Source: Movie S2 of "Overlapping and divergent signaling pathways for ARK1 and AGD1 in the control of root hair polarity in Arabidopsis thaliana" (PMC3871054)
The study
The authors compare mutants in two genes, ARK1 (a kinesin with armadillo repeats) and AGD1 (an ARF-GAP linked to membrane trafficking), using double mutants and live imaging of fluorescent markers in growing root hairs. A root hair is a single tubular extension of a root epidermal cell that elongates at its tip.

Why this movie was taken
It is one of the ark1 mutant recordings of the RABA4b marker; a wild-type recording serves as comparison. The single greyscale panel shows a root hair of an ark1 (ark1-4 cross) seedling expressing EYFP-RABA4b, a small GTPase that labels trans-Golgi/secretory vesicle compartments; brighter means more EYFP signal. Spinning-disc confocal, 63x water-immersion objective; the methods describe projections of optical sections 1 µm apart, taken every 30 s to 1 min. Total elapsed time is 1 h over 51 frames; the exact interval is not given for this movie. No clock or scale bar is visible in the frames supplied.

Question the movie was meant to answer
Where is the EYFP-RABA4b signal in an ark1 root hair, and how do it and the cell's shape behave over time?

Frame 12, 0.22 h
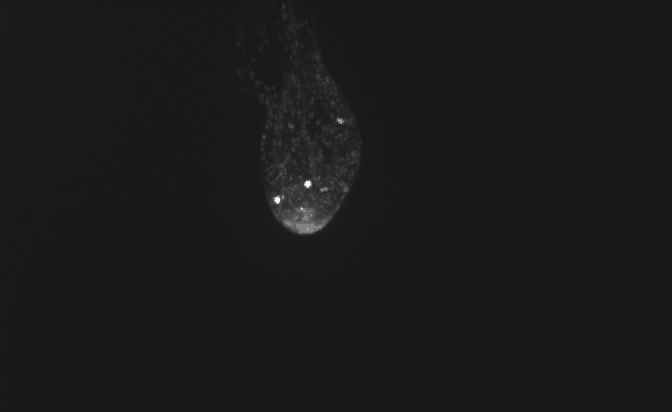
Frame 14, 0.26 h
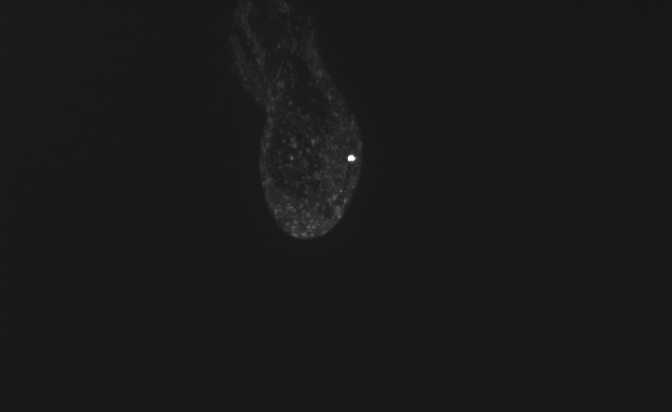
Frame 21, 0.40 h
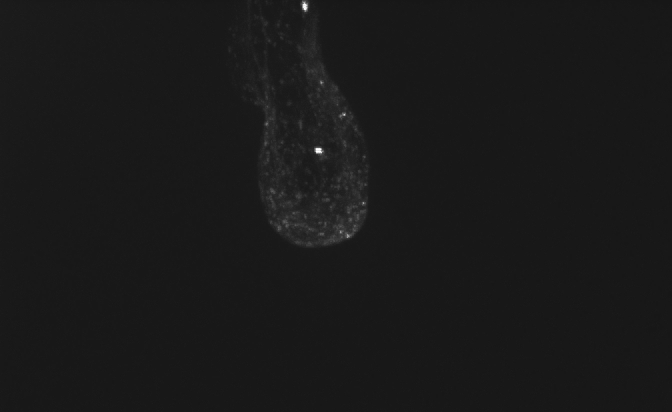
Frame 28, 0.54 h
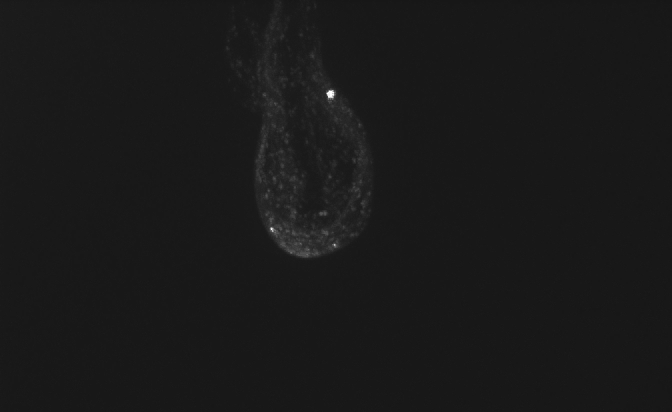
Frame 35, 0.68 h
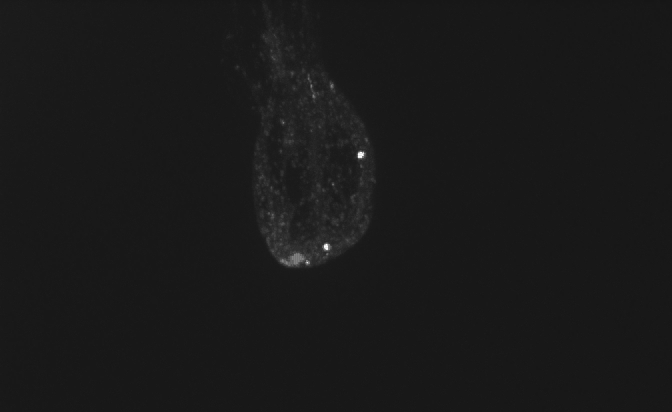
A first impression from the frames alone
The dome starts to expand on a new side before the RABA4b haze gathers there. Frames: the opposite shoulder began to bulge by about 0.26 h, with marker concentrated there from 0.28 h. It expanded again from about 0.70 h while marker was elsewhere or spread out, and the focus formed there at about 0.78-0.82 h. The lag is a few minutes. Established: RABA4b vesicles supply tip growth and are usually read as marking the growth site. Inference: in this ark1 cell the vesicle pool may follow a site set upstream (ROP domain, calcium, local wall yielding), so ARK1 could act on the anchoring of that site rather than on vesicle targeting. There are only two clear switches in one cell, and changing imaged depth can hide a faint focus.

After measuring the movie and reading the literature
Swelling root hair: expansion shifts sides before vesicles
In one swelling root hair of the ark1 mutant, the expanding side of the tip changed three times in an hour and the glow of secretory vesicles changed sides later each time (3 of 3, about one to five frames later, in one cell), clearly at the right shoulder but only weakly on the left.

One cell carries this finding, and the one other hair that could test it does not support it. The waving ark1 hair (Movie S3) gives a raw lag like the one below, but a simulated hair of that shape with no lag gives nearly the same. The wild-type hair grows straight and cannot test the order. The ROP2 movie gave answers of both signs.

Within the swelling ark1 hair, the dome does not inflate evenly. A single patch of expansion visits the left/apex, the right shoulder, the left and the right again within the hour. The diffuse RABA4b haze makes the same tour. The paper says swelling hairs show no preferential accumulation; brightened frames show a weak focus at the right shoulder in frames 15-20 and at the left in frames 32 and 35.

Expansion changed side at frames 9.7, 21.2 and 35.2, the marker at 10.7, 24.0 and 40.0: later in 3 of 3 reversals, the first only just beyond the bias of the method. Cross-correlation puts the marker about three frames late, r near 0.9 against 0.65 at zero lag, across thresholds, drift correction, outline geometry and edge definition. Simulated hairs with the marker exactly on the growing patch read under one frame; true lags of two or three frames reproduce the data. The corrected lag is about 2-3 frames, 2.4-3.6 minutes at the nominal interval.

The lag is uneven. It is strong on the right shoulder and absent, within bias, from the left-apical flank to just right of the apex. Arrival on the left is only half a frame late, while departure from both old sides is slow. Part of the lag is therefore lingering rather than late arrival.

What is seen is timing. What sets the site is untested. The visible vesicle pool may follow a site set by ROP, calcium or wall yielding; cytoplasm may simply fill a shoulder that has bulged, which fits almost as well; or a faint docked pool may arrive first unseen. Nothing here tests ARK1's role.

The source paper gives both orders for the waving hair: the text has marker movement followed by turning, the Fig 4C legend has the marker following the turn. It reports neither the wandering nor its timing in this hair. RabA1d elsewhere oscillates in phase with root hair growth. What is left as new is one measured single-cell lag, of a kind already asserted in a legend.

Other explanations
1. Cytoplasm filling: the bulged side gains marker-bearing cytoplasm and brightens later. Shape asymmetry plus instantaneous velocity plus a trend gives R2 0.92, against 0.88 for velocity 3 frames earlier (more terms). Not excluded without a cytosolic reference. About 0.35.
2. Slow departure rather than late arrival: falls lag 1.9-3.7 frames; arrivals 3.9, 0.5 and 1.6. Explains part, and would weaken the reader's wording that gathering is late. About 0.35, overlaps with the others.
3. A faint early focus missed: a small docked pool, or frame-to-frame flicker from changing depth, could hide first arrival. Not excluded. About 0.25.
4. Analysis bias (edge, drift, contour geometry): accounts for about 0.6-0.9 of about 3 frames in the cross-correlation, and most of the first reversal's 1.0. As the whole cause, about 0.15.
5. Chance alignment of two slow oscillations with about 1.5 cycles: p 0.02, one cell.

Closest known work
Nearest opened: PMC3871054 (source; passages, Figs 4 and 5): same marker and mutant; one legend already asserts the same order for the waving hair, the text asserts the reverse; no timing. Left as new: a measured lag, in the swelling hair, in one cell.
PMC4180857 (opened, passages): GFP-RabA1d at root hair tips in phase with growth, R2 0.72; forward growth only, no side switching.
PMC5371762 (search abstract only, not opened): lily pollen tube secretion anticipates growth, calcium follows; opposite order for secretion, other cell type.
PMC7504304 (search abstract only): K+ oscillation leads root hair growth.
PMC3792037 (search abstract only): myosin XIK at root hair tips; no side-switch timing seen.
Yoo et al. 2012 on agd1 was not found in the search and not read; it may hold similar statements.

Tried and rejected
As causes of the lag, tested and insufficient: marker-driven edge bias, lateral drift, bright puncta (clipped at 25 counts: 3.4 frames).

As support, rejected: S3. Its angle lag of 1.95-3.35 frames (r 0.87-0.97) looked like a repeat, but zero-lag simulation gives 1.75-2.6. Some settings exceed it (thr 6 thin rim 3.05; thr 12 low clip 3.35), others do not; a 4-pixel rim at low threshold ran to the 8-frame limit. Its right-minus-left map gave 2.2-10 frames, some at the search limit, and peak magnitude put the marker 6 frames ahead (r 0.5); these disagree and are not used.
S1 wild type: 5.2 frames at r 0.43, meaningless for a straight hair.
S5 ROP2: +1.0, +1.65, -1.9, -2.0, -2.6, -4.3 and -8 frames by method; no conclusion.

In S2, per-direction lags near the apex and left are within bias. Polar left radii after frame 47 fail over the dark vacuole. The polar column of the simulation failed, so the polar lag has no bias control of its own.

